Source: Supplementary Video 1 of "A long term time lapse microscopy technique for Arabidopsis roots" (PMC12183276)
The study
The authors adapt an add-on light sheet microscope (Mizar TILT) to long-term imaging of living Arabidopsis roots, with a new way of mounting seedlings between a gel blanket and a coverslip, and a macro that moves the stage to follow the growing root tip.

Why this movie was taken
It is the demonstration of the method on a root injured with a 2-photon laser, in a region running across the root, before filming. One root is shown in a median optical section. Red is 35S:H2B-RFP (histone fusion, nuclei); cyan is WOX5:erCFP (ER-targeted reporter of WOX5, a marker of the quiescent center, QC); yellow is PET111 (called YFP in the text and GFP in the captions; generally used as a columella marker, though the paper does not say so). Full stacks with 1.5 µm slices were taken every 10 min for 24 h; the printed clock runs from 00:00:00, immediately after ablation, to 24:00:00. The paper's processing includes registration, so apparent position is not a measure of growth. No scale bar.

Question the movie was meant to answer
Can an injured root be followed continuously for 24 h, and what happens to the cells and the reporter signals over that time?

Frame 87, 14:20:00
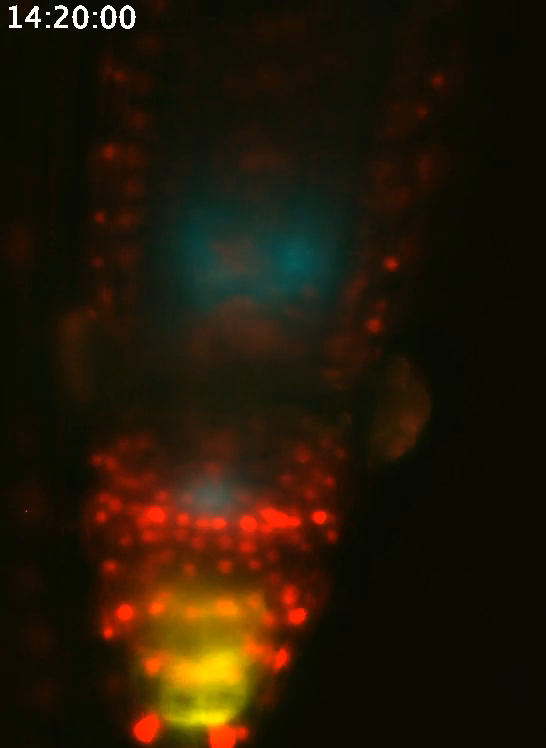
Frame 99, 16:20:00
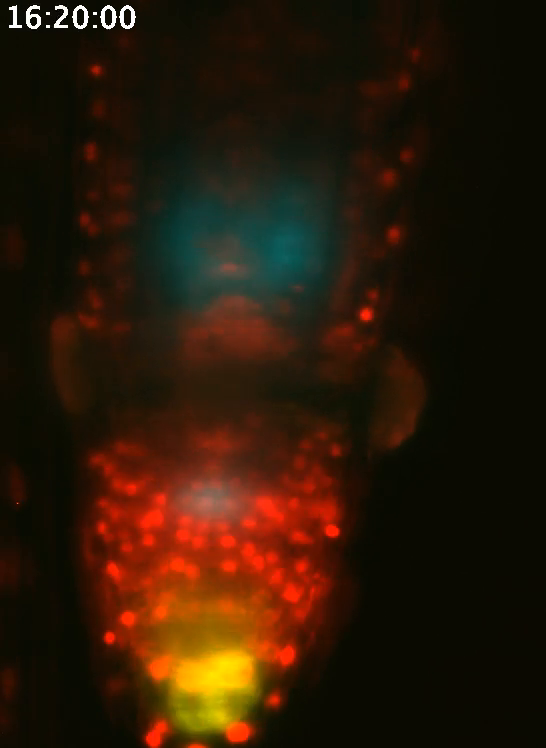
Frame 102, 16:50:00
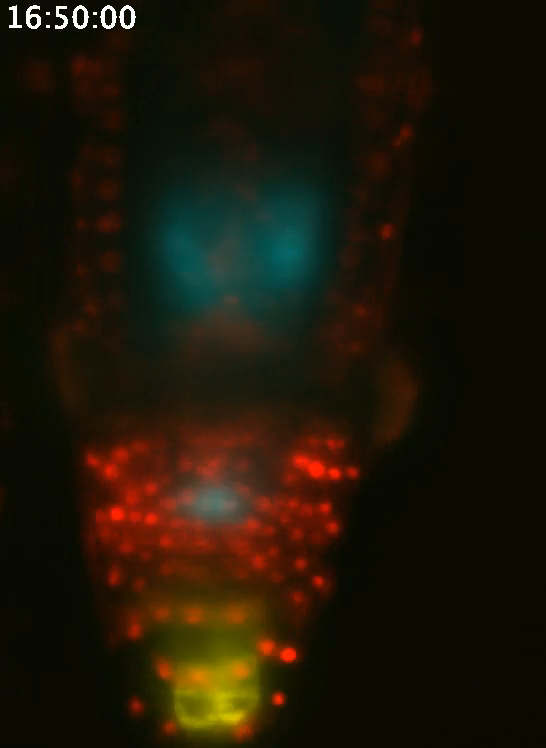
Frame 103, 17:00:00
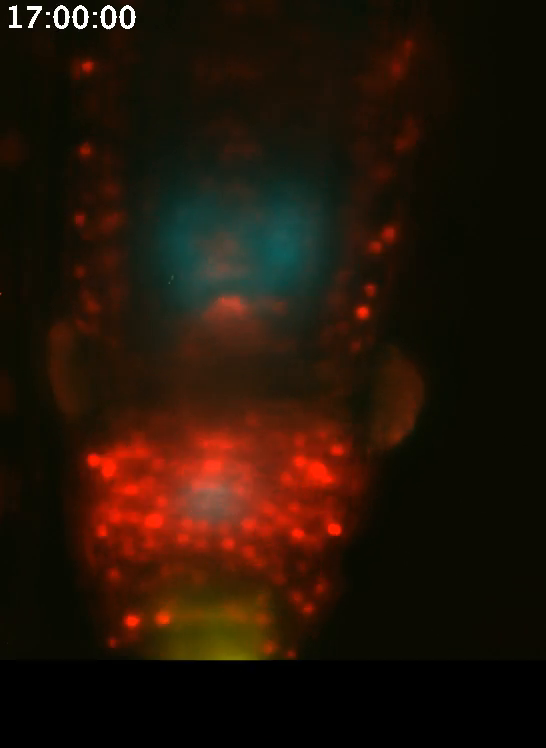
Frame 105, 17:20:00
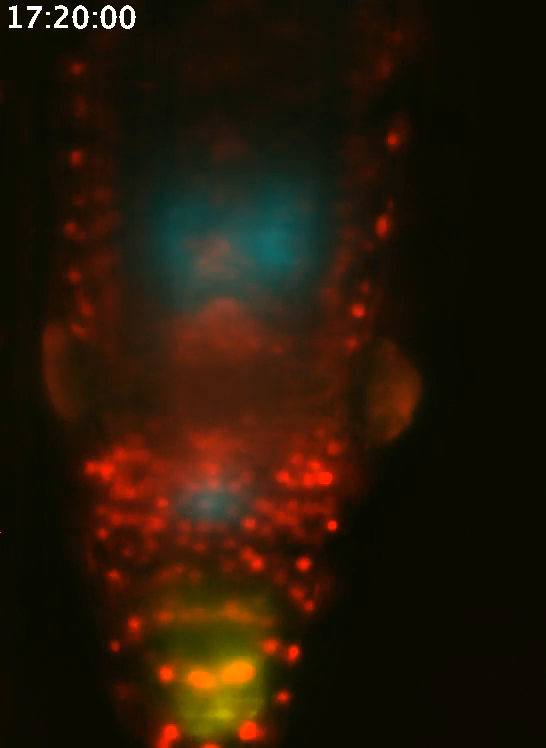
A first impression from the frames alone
H2B-RFP climbs over about ten hours, mainly in the tip cut off from the root. My notes treated each H2B-RFP brightening below the wound as a passing flare. Seen in order, the flares ride on a rising floor. Tip nuclei are modest until about 13:40, brighter at 16:20 to 17:40, and often merge into saturated areas after 20:00. Dips such as 18:00 are temporary. Most shootward nuclei rise far less, and the expelled material does not brighten, so a uniform gain in illumination is a poor explanation. In general, a stable histone fusion is diluted by division. A tip that keeps expressing it while cycling slowly, arresting in G2 or endoreduplicating would accumulate it. Stress-raised 35S activity, a better-placed light sheet, or clearing tissue are alternatives.

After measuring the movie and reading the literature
Late root-tip brightening is probably mostly imaging
In one filmed root, nuclei in the cut-off tip look about three times brighter by the end, but intact tissue above the wound and non-nuclear material squeezed from it also brighten about 1.3- to 2.8-fold, so much of the change is probably in how the root was lit and imaged; a smaller extra rise in the tip cannot be ruled out.

A laser cut separates the end of one Arabidopsis root from the rest, and all nuclei carry a red histone. The first reader saw the severed tip redden over ten hours and suggested its cells accumulate histone because they stop diluting it by dividing. The decisive tests, signal summed per nucleus in 3D and an uncut root, cannot be run: only this film is available, and the other movie shows mounting.

The brightening is seen. Wound-margin nuclei, by their lower quartile, rise about threefold between 12-14 h and 22-24 h, a lower bound because 62% of peaks there are near saturation. It is not a slow climb: the tip starts bright, dims, flares, nearly darkens at 18:00, then steps up.

The controls behind the biological reading do not hold. The one measurable expelled body, which is not nuclear, doubles; this survives 9 of 9 box placements, and the dark column beside it barely changes. Right epidermis rises 2.8x and stele 2.36x; left epidermis only 1.28x or 1.5x by lower quartile. All four reference regions rise. Tip/stele is 3.5 before and 3.2 at the end.

Timing also points to optics. At 18:20-18:40 the tip nearly triples, the empty field shifts and tissue blurs. Shortly before, the tip lost two thirds of its red in twenty minutes while stele gained. A stable histone should not come and go like that; this step is inference.

Several measurements go the other way. Compared with epidermis on the same side, tip nuclei are still up 1.34-1.56x at 20-22 h. Against the first three hours, the tip gains over 6 of 6 reference measures, by 1.37-3.14x, partly because the references dimmed early. Channels and regions do not move together, so a uniform gain is excluded. With other baselines the excess shrinks or reverses (margin/expelled 0.71 against 37-54).

The paper shows the same brightening in Figure 4B, abrupt between 18:00 and 19:00, and does not discuss it in the text read. Its Methods warn that a slightly misplaced sheet lights a growing root unevenly; Figure 4D shows this root moving.

I conclude that the late rise in this root is mainly an imaging effect, about 70% likely. Seen: the shared rise and the abrupt swings. Untested: the optical cause, and whether a smaller tip-specific gain lies beneath. Slow cycling or endoreduplication is neither shown nor excluded. Raw stacks, metadata and an uncut root would settle it.

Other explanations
A. H2B-RFP accumulates in slow-cycling, G2-arrested or endoreduplicating tip cells. Needs per-nucleus integrated signal, DNA content and a cell-cycle reporter: none can be run here. For: same-side excess 1.34-1.56x in 121-132 and the early-baseline excess. Against: tip/stele flat over the claimed window; expelled material rises; no clear tip-specific nuclear enlargement (tip edges 13.6/14.0 -> 15.7/14.9 px, shoot epidermis 13.3/13.0 -> 14.2/14.8 px for left/right, only 25 unclipped measurements per tip edge at the end), which is a weak test. About 12% as main cause; perhaps 30% as a minor contributor.
B. Wound- or stress-raised 35S activity in the tip. Same evidence. About 5%.
C. Dilution and displacement of the references instead of tip gain: dividing, expanding shootward cells dim. Fits part of the fall in references over 0-10 h (margin/stele rises early), but not their late rise. About 5% for the claimed window.
D. Haze or crosstalk from the saturated tip lifts the references and masks a tip-only rise. Possible for stele; unlikely for the expelled body (adjacent dark column 0 -> 3) and right epidermis (local contrast 25 -> 62). About 8% as main explanation.
E. Display clipping alone explains merged nuclei, not the unclipped rise.

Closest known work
Nearest opened: PMC12183276 (source): same root, brightening visible in Fig 4B without comment; names sheet misplacement as a cause of uneven illumination. What is left as new is only the measurement that reference regions rise too, plus an unresolved tip excess.
PMC10760015 (opened, keyword passages only): same laboratory, same kind of 2-photon tip isolation with light-sheet PlaCCI imaging; coordinated G1 exit about 6 h after ablation and shortened G1 in the shootward regeneration zone; laser power set per experiment for distance to sheet entry; no photobleaching seen. Passages read do not cover histone intensity in the severed tip.
PMC11706681 (opened, keyword passages only): regenerating roots with the tip excised, so no severed-tip comparison.
PMC6446972 (title and abstract only): division intervals around the stem cell niche.
Searches for H2B or 35S signal rising in severed or slow-cycling tips found nothing closer.

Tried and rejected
Channel correlation: tip red follows wound-band red (0.65-0.70), weakly stele (0.35-0.37), hardly cyan or yellow, and expelled material 0.17-0.24 (first, flawed box); this speaks against a single global gain and is why I claim only a regional change. That fixed-box expelled measure could include nuclei; replaced by a moving box, checked for placement and haze. Raw tip/stele replaced by a background-subtracted ratio. Nuclear width is inconclusive late because few tip nuclei are unclipped. Baseline choice was tested and changes the size of the tip excess from below 1 to above 3; I no longer quote a single value. Individual nuclei were not tracked; too crowded and clipped.

